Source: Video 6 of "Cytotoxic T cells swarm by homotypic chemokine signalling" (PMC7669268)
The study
The authors embed primary mouse cytotoxic T lymphocytes (CTLs) in 3D collagen next to a tumouroid, a dense mass of tumour cells in collagen, and track them to study how CTL populations move around tumour targets.

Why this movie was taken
To follow individual CTLs over a long range, up to about 2 mm from the tumouroid. CTLs (green) are from OT1 mice, whose T cell receptor recognises the SIINFEKL peptide. The tumouroid (magenta, at the left edge) contains EL4 mouse lymphoma cells. Top panel: non-cognate tumouroid (EL4 without the peptide). Bottom panel: cognate tumouroid (EL4 pulsed with SIINFEKL) with OT1 CTLs already embedded in it. The exact green label is not stated for this movie. 3D confocal time-lapse, about 2 h; printed clocks (h:min:s) run from 0:00:00 to 2:04:00 (top) and 2:00:28 (bottom). Scale bars 200 µm.

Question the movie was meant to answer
How do CTLs at different distances from the tumouroid move and distribute over time, and does this differ between the two panels?

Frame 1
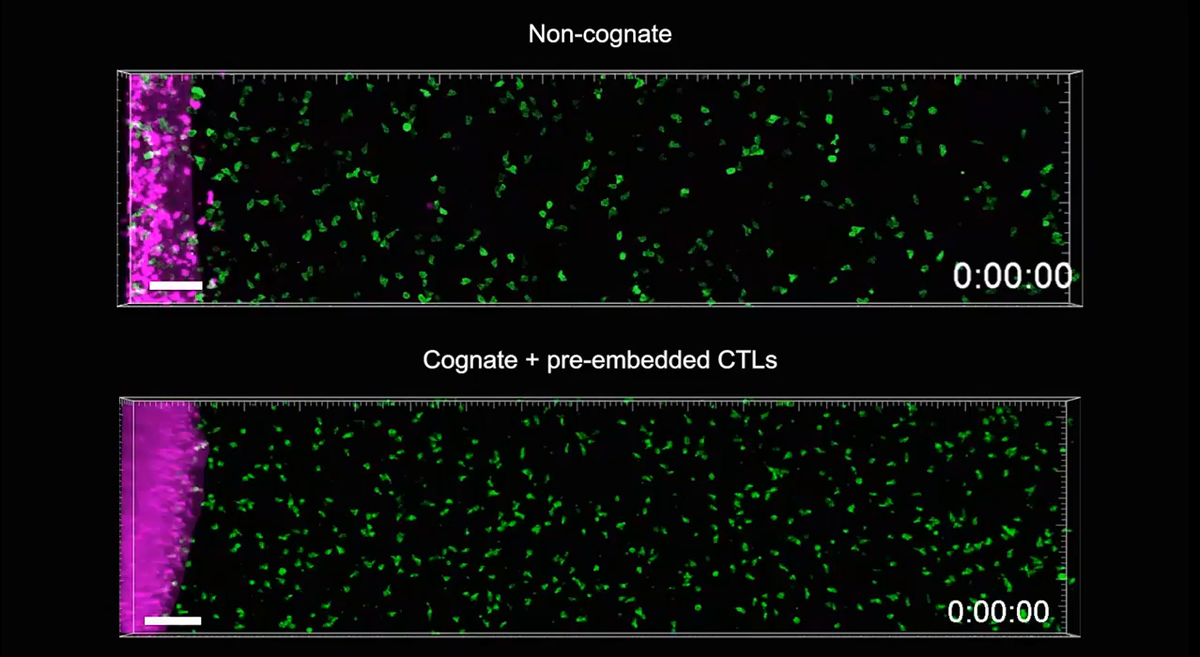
Cytotoxic T lymphocytes (CTLs) kill by contact, so each must first reach a target through the matrix. In collagen, T cells generally crawl in an amoeboid way, using actin-driven protrusion at the front and myosin contraction at the rear, with little need for adhesion or matrix digestion. Here OT1 CTLs share a gel with a mass of EL4 lymphoma cells. Their receptor should engage only SIINFEKL-pulsed EL4 cells, which in other work triggers arrest, calcium signalling, granule release and secretion of cytokines and chemokines. The CTLs pre-embedded in the cognate tumouroid can therefore meet antigen at once, probably before imaging began, and the test is whether their activation changes the movement of CTLs up to 2 mm away, which have touched no target. The non-cognate tumouroid controls for the tumour mass without antigen.

At time zero, CTLs are scattered across both gels with no clear build-up at either tumour border. Many are elongated or irregular rather than round, as expected of motile cells, though one frame cannot show speed or direction. Some CTLs already overlap the non-cognate tumouroid, so presence there does not require antigen. Little CTL signal shows deep in the cognate tumouroid, so the embedded CTLs are either masked by the dense tumour signal or do not carry this label. The cognate gel holds more CTLs, so each panel is best judged against its own start.

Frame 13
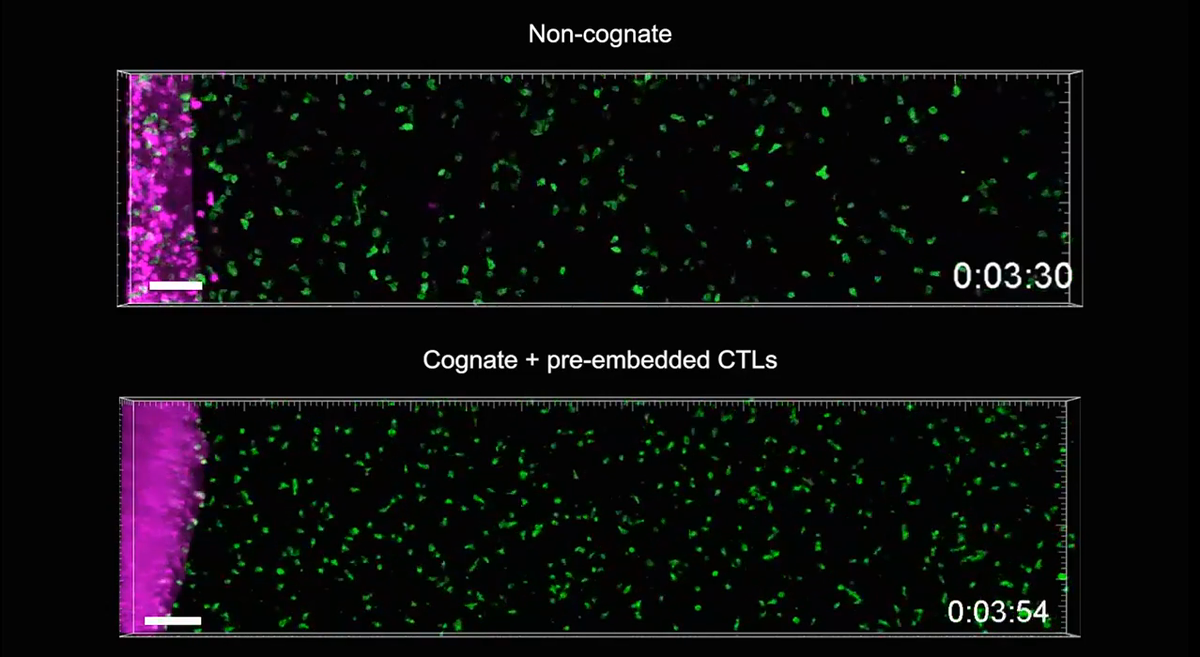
CTLs in the cognate gel are already moving with a shared direction near the tumouroid, while those in the non-cognate gel search at random. Within about 400 µm of the cognate border, roughly four fifths of the moving CTLs head toward the tumour, drifting inward at about 5 µm/min; the bias is weaker from 400 to 800 µm and not clear beyond. Embedded CTLs activated by SIINFEKL could be secreting a chemokine that guides these cells, having started before imaging. Border CTL signal has not grown yet, because at such speeds cells cover only tens of micrometres in this time.

Non-cognate CTLs change position and outline just as actively, but without a net direction, so basal motility needs no antigen. EL4 cells outside that tumouroid stay put, so the gel is not drifting. In the same gel, one long, thin form appears by about 2:30 and persists; it is probably a CTL squeezing along a collagen gap, or several in single file. Roughly 800 µm from that tumouroid, a bright, smooth, spherical CTL begins to elongate, which could be the start of a cell division.

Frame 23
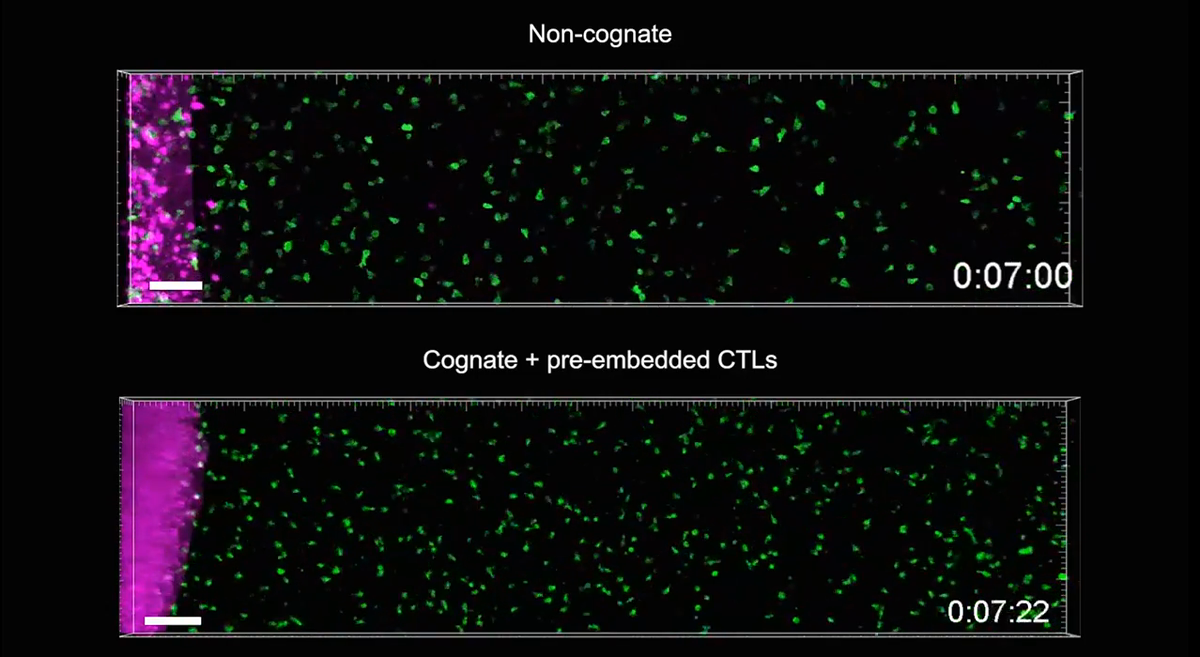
CTLs within about 800 µm of the cognate tumouroid are now streaming toward it. Some 80% of the moving cells there head inward, at a mean of nearly 7 µm/min, while those beyond 800 µm still show little bias. Cells this far out have not touched the tumour, so a diffusible signal from it, probably chemokine from activated CTLs, is the likeliest guide. The stream has not yet raised the number of CTL foci at the border.

Non-cognate CTLs remain independent crawlers without net direction. The long, thin form there breaks into a row of separate cells by about 5:00 and has largely dispersed by 7:00. This favours single file over one stretched CTL; the cells probably shared a gap in the collagen and, with no sign of lasting adhesion, moved apart. One bright CTL far from that tumouroid travels roughly 50 µm in 3.5 min. The smooth, bright CTL nearer the tumouroid stays in place because it is probably dividing: it has lengthened and by 7:00 shows two lobes with a waist between them.

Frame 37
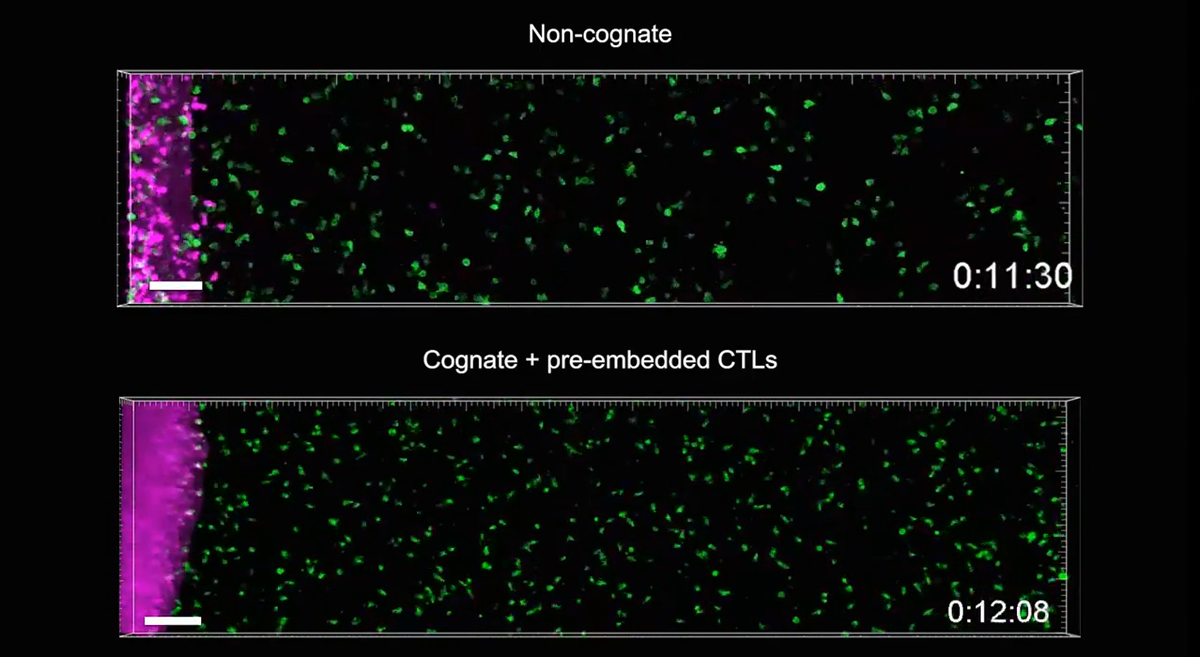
The inward stream of CTLs in the cognate gel persists between the border and about 800 µm, with some three quarters of moving cells heading toward the tumour. The bias is strongest at 400-800 µm and slightly weaker next to the border, with only a slight tendency farther out. At typical diffusion rates, a chemokine released at time zero would by now have spread several hundred micrometres, which fits the reach of the response. CTL foci at the border have not yet multiplied, so recruitment shows first as direction and only later as numbers.

Non-cognate CTLs keep patrolling without a shared direction. Well away from that tumouroid, a few draw into a small bright knot between about 9:30 and 11:30, and others line up in short rows. No EL4 signal is visible at either site; chance meetings, shared collagen paths or brief LFA-1/ICAM-1 adhesion could each explain it. The two-lobed CTL tightens its waist into a figure of eight by 11:30, as in cytokinesis. A second bright CTL, farther out, has stopped crawling and is becoming compact.

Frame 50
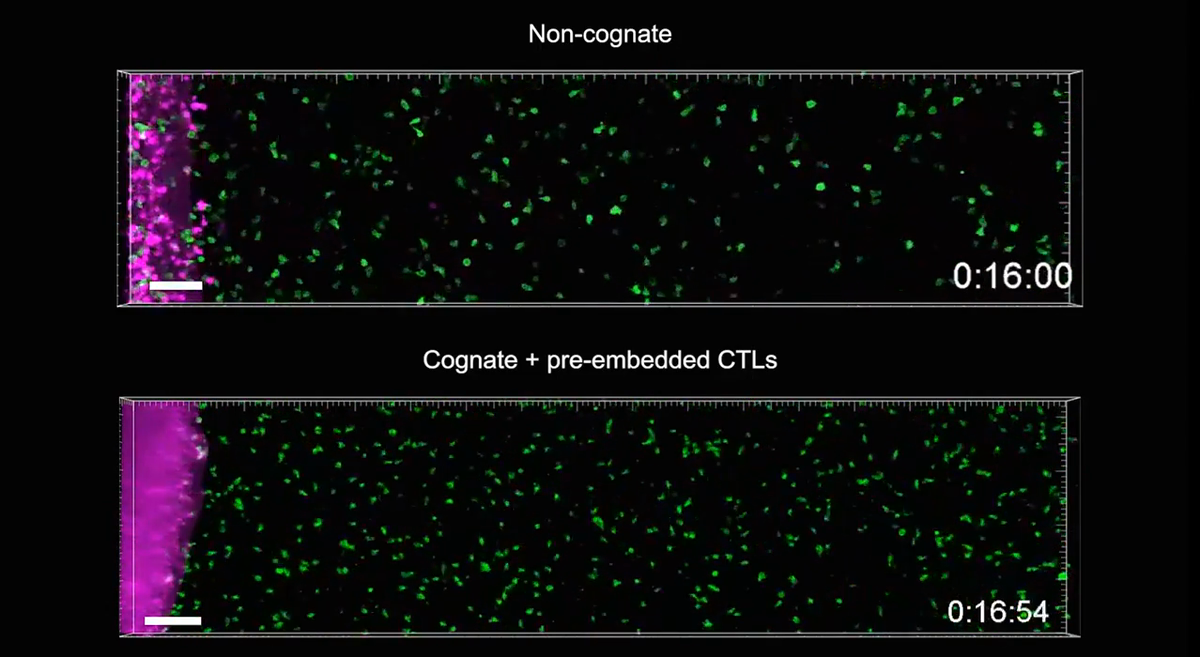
The zone of directed migration in the cognate gel is moving outward. CTLs 400-800 µm from the tumouroid still stream inward at more than 5 µm/min, those at 800-1200 µm are beginning to, and the bias within 400 µm has weakened. A guiding signal whose steep edge travels away from the tumour would do this, leaving a shallower gradient or desensitised cells behind it. At the border itself, CTL signal brightens at one spot from about 14:00 and persists while another lower down fades, so arrival has not yet built a layer.

Non-cognate CTLs show no such pattern; the distant knot loosens from about 12:30 and has dispersed by 16:00, which favours brief, reversible meetings. The two-lobed CTL completes what is almost certainly a division: from about 13:30 the lobes pull apart and by 16:00 two similar tear-drop cells crawl away from each other. These CTLs are therefore still proliferating without tumour antigen. The compact bright CTL farther out stays put, which could be mitotic rounding, a long pause or ill health.

Fewer outlying EL4 cells are visible at the non-cognate edge, but movement out of the imaged depth could explain this.

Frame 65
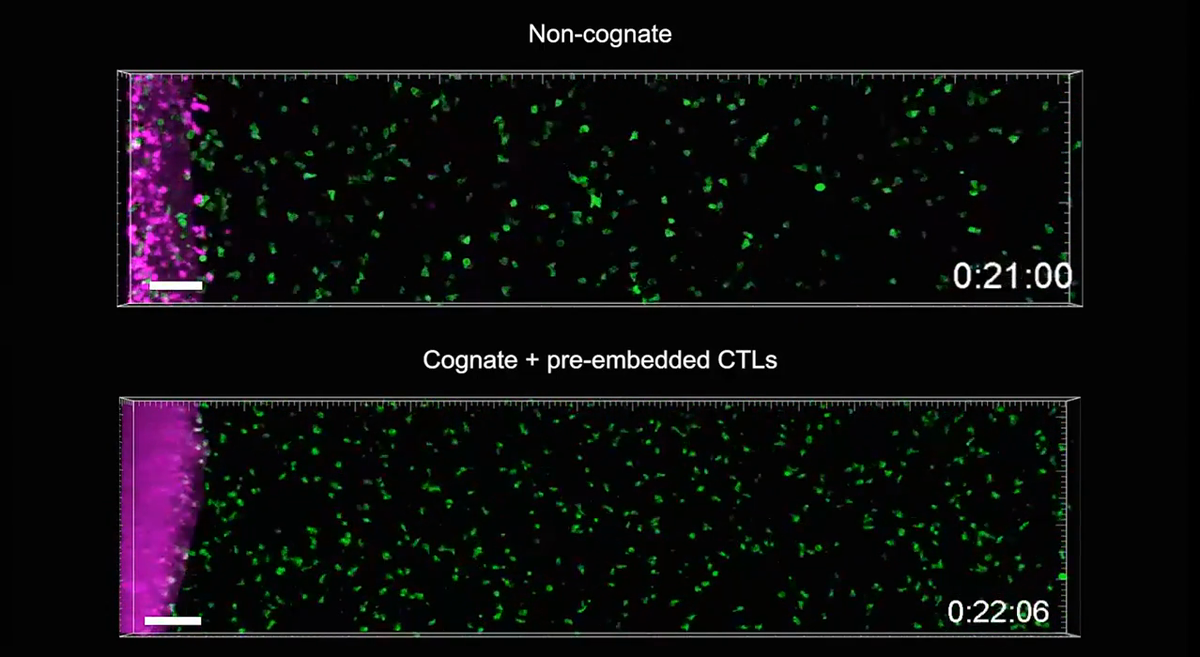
The wave of inward migration has reached about 1.6 mm into the cognate gel. Between 400 and 1600 µm, some three quarters of moving CTLs head toward the tumouroid, most consistently at 800-1200 µm; within 400 µm the bias is now small, and beyond 1.6 mm it is absent or slight. The band advances tens of micrometres per minute, several times faster than CTLs crawl, so a signal is spreading and the cells respond where it passes. Meanwhile, foci at the border rise for the first time, dotting much of the edge by about 22:00. Antigen-driven arrest of these arrivals, or embedded CTLs moving outward, could each produce this.

In the non-cognate gel, without net direction, CTLs more than 1 mm from the tumouroid converge from about 17:00 into a branched group by 19:30, still joined at 21:00. A smaller group at the lower edge lasts the whole interval. Neither site shows EL4 signal; reversible adhesion or shared collagen paths are plausible. The bright, stationary CTL farther out is now a smooth oval while its neighbours crawl, consistent with mitotic rounding.

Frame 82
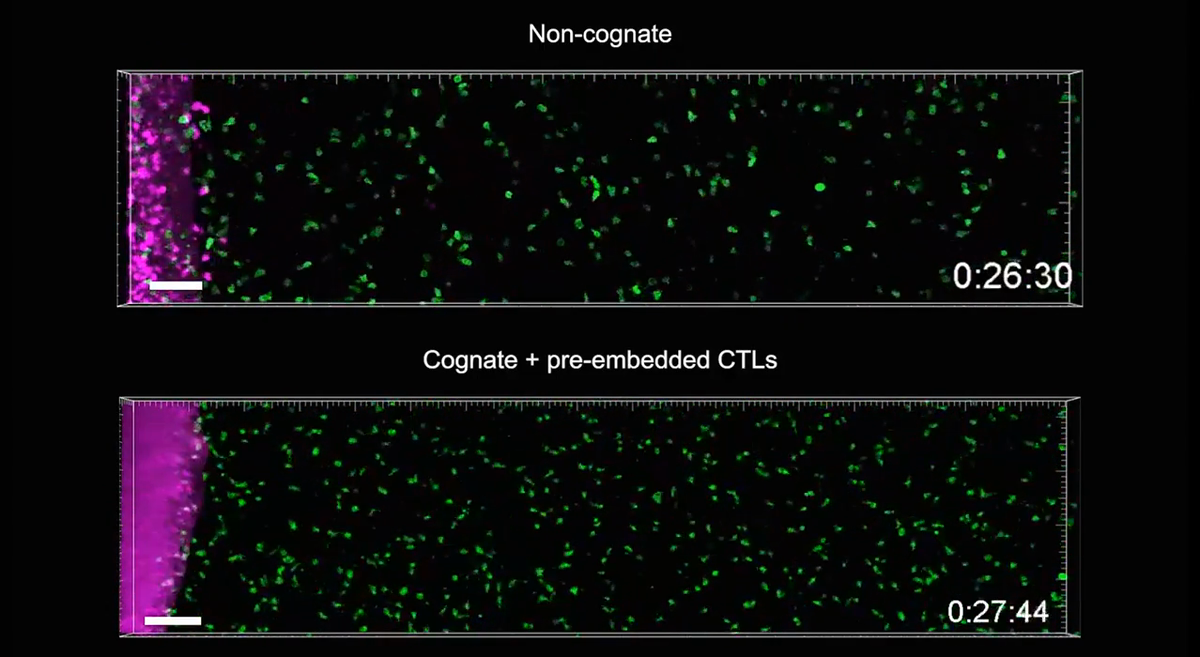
Directed migration in the cognate gel is now strongest about 800-1600 µm from the tumouroid, where some 80% of moving CTLs head inward at 5-7 µm/min. Those at 1.6-2.6 mm are starting to turn the same way, while cells within 400 µm have returned to nearly undirected crawling. A passing signal explains both: CTLs respond at its advancing edge, then lose the gradient or their sensitivity to it. At the border, foci still dot the edge at 27:44 without a further rise. Arrest by SIINFEKL could hold some cells there, but individual foci cannot be followed confidently.

Non-cognate CTLs at every distance keep crawling without an inward bias, so the tumour mass alone does not set up this response. CTLs also overlap or abut EL4 cells at that edge, so contact alone is not evidence of antigen recognition. The branched group has partly separated around a bright core, and the lower-edge group has loosened, favouring reversible association. The smooth oval CTL farther out remains still and rounded.

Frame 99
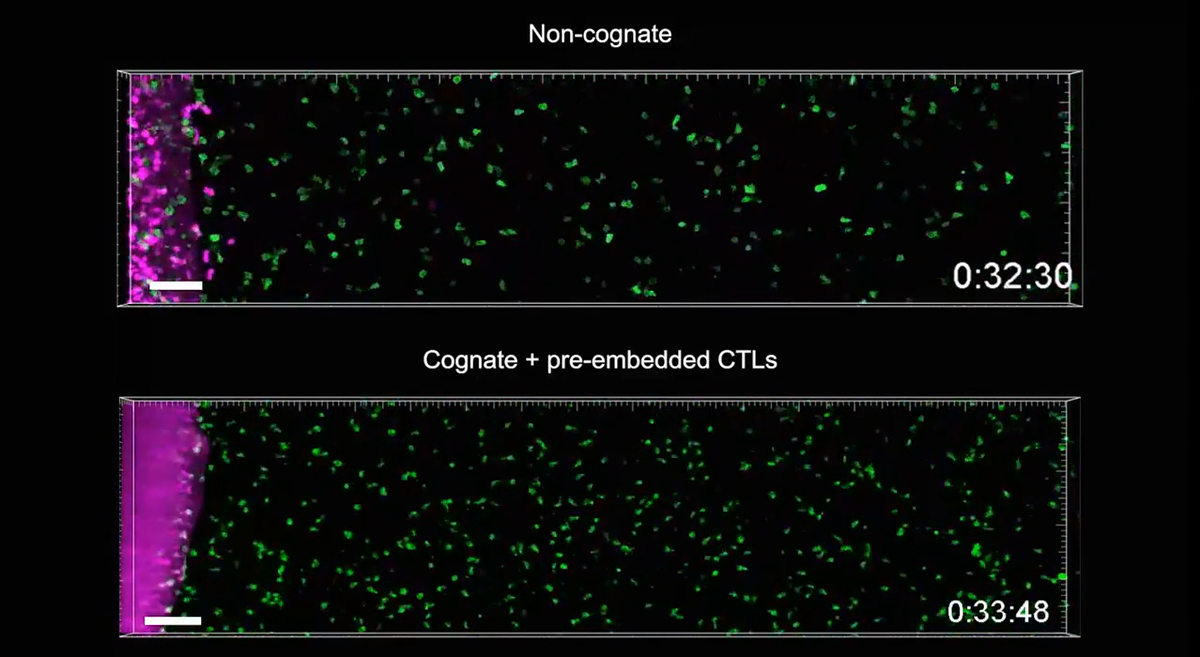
The band of inward-moving CTLs now spans about 0.8-2.6 mm from the cognate tumouroid, with three quarters of moving cells heading in at 5-6 µm/min, while CTLs beyond that still show no bias. Cells more than 2 mm away are thus responding to tumour they cannot have touched, within about half an hour. That is faster than simple chemokine diffusion from time zero would predict, although release inside the tumouroid may have begun earlier. Relay, with responding CTLs secreting more attractant, is an alternative. Border foci persist without a clear further gain.

Near the far end of the same gel, neighbours draw together from about 30:46 into a bright knot by 31:38, looser but recognisable at 33:48; no EL4 signal lies there, so it probably reflects a chance or reversible meeting.

In the non-cognate gel, still undirected, the core of the branched group has dispersed. The smooth oval CTL far out lengthens from about 29:30 and is pinched at its middle by 32:30, so its long stillness was probably mitotic rounding and it is now dividing. Individual EL4 cells remain distinct at that edge, giving no support to killing.

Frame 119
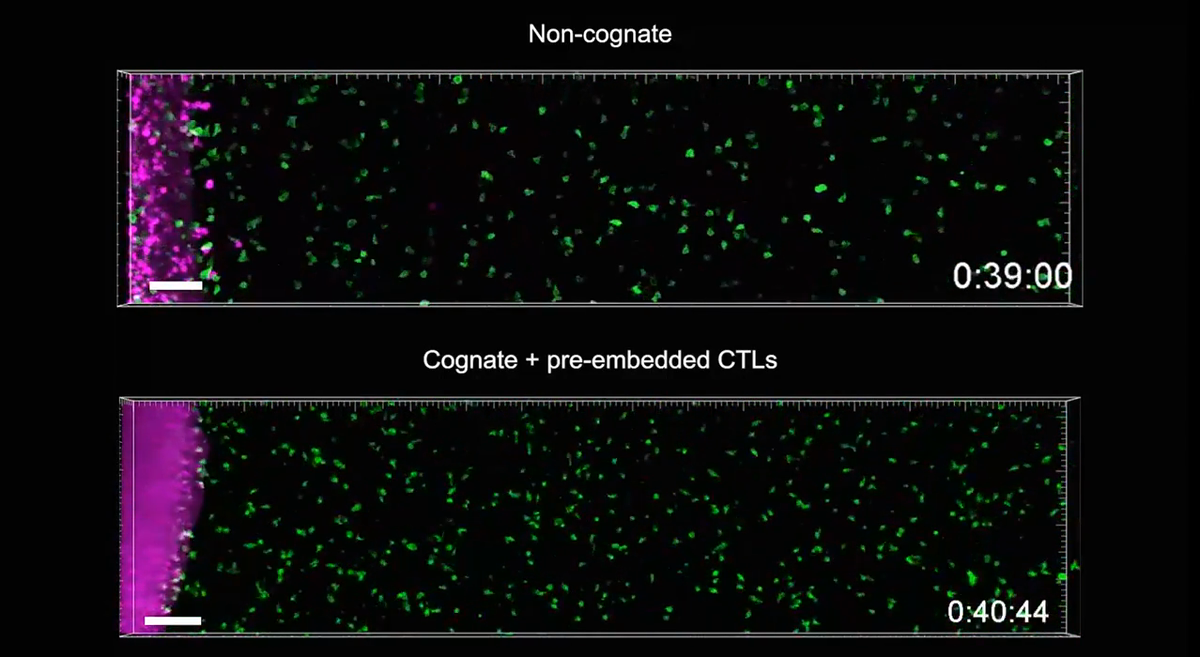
The recruitment wave continues outward through the cognate gel. CTLs from about 1.2 to 2.6 mm now carry the strongest inward bias, and a weaker one appears beyond 2.6 mm, while cells within 400 µm show none and those at 400-1200 µm only a slight one. Behind the wave the CTLs have also slowed, so passage of the signal is followed by less active searching. At the border, several foci appear along the upper bulge from about 36:00 and persist to 40:44 alongside others lower down. SIINFEKL engagement could be halting arriving CTLs there; outward movement of embedded CTLs remains possible.

The control calls for restraint about contacts: by 39:00, CTLs also gather against EL4 cells at the lower non-cognate edge. Random arrival, or slower crawling where cells and matrix are crowded, can therefore produce border contacts without antigen. Those EL4 cells remain visible, giving no sign of killing. Non-cognate CTLs still show no overall inward bias. A group at that gel's lower edge is still present, and the dividing CTL far out remains a joined two-lobed pair.

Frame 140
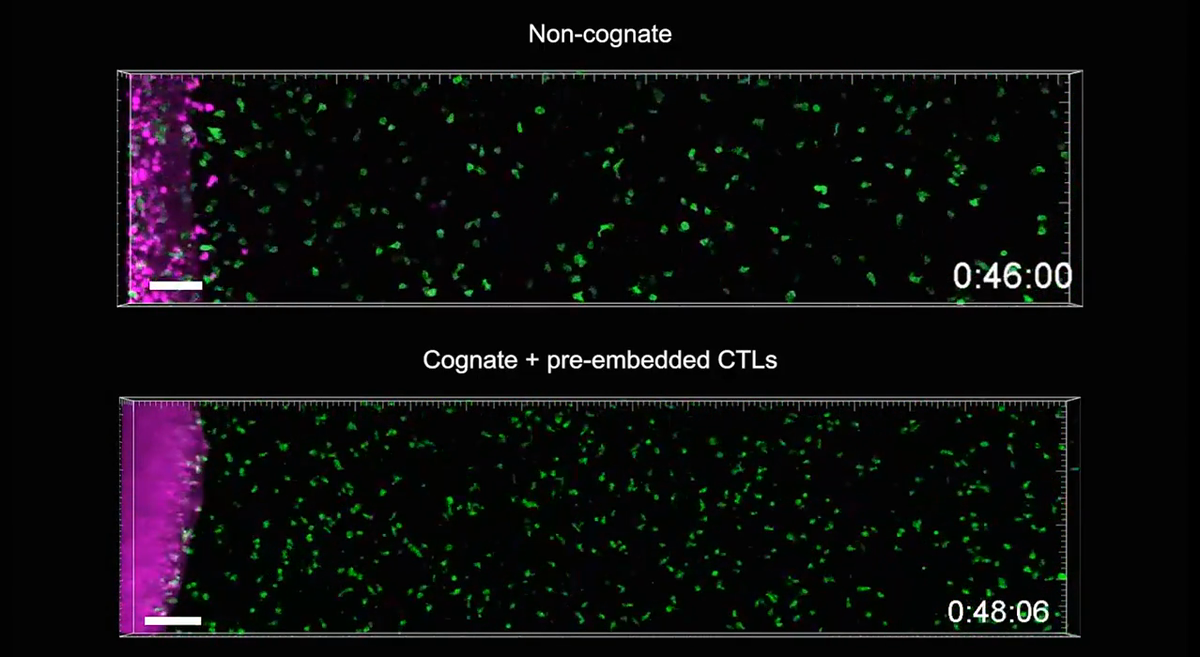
CTLs between about 1.6 and 2.6 mm from the cognate tumouroid are now the ones streaming inward, at roughly 4 µm/min, while those within 800 µm crawl without net direction and more slowly than in the first half hour. The signal has therefore outrun the cells: each zone is mobilised in turn, and those nearest remain in a slower, local search. Foci persist along the border to 48:06, but the upper ones do not build further. Turnover of arriving CTLs and stable antigen-driven arrest both remain possible.

At the non-cognate edge, contact with EL4 cells is made and broken without visible antigen-driven arrest. One CTL overlaps an outlying EL4 cell until about 43:30; by 46:00 it lies beside the cell and the gathering has thinned, while EL4 signal remains. Higher on the same edge, a bright, irregular CTL changes shape but lingers, so slow exit from the border does not require SIINFEKL.

Rows and groups in both gels dissolve and re-form. The two-lobed CTL far out in the non-cognate gel starts to separate by 46:00, one part already changing shape, as expected of daughters resuming migration.

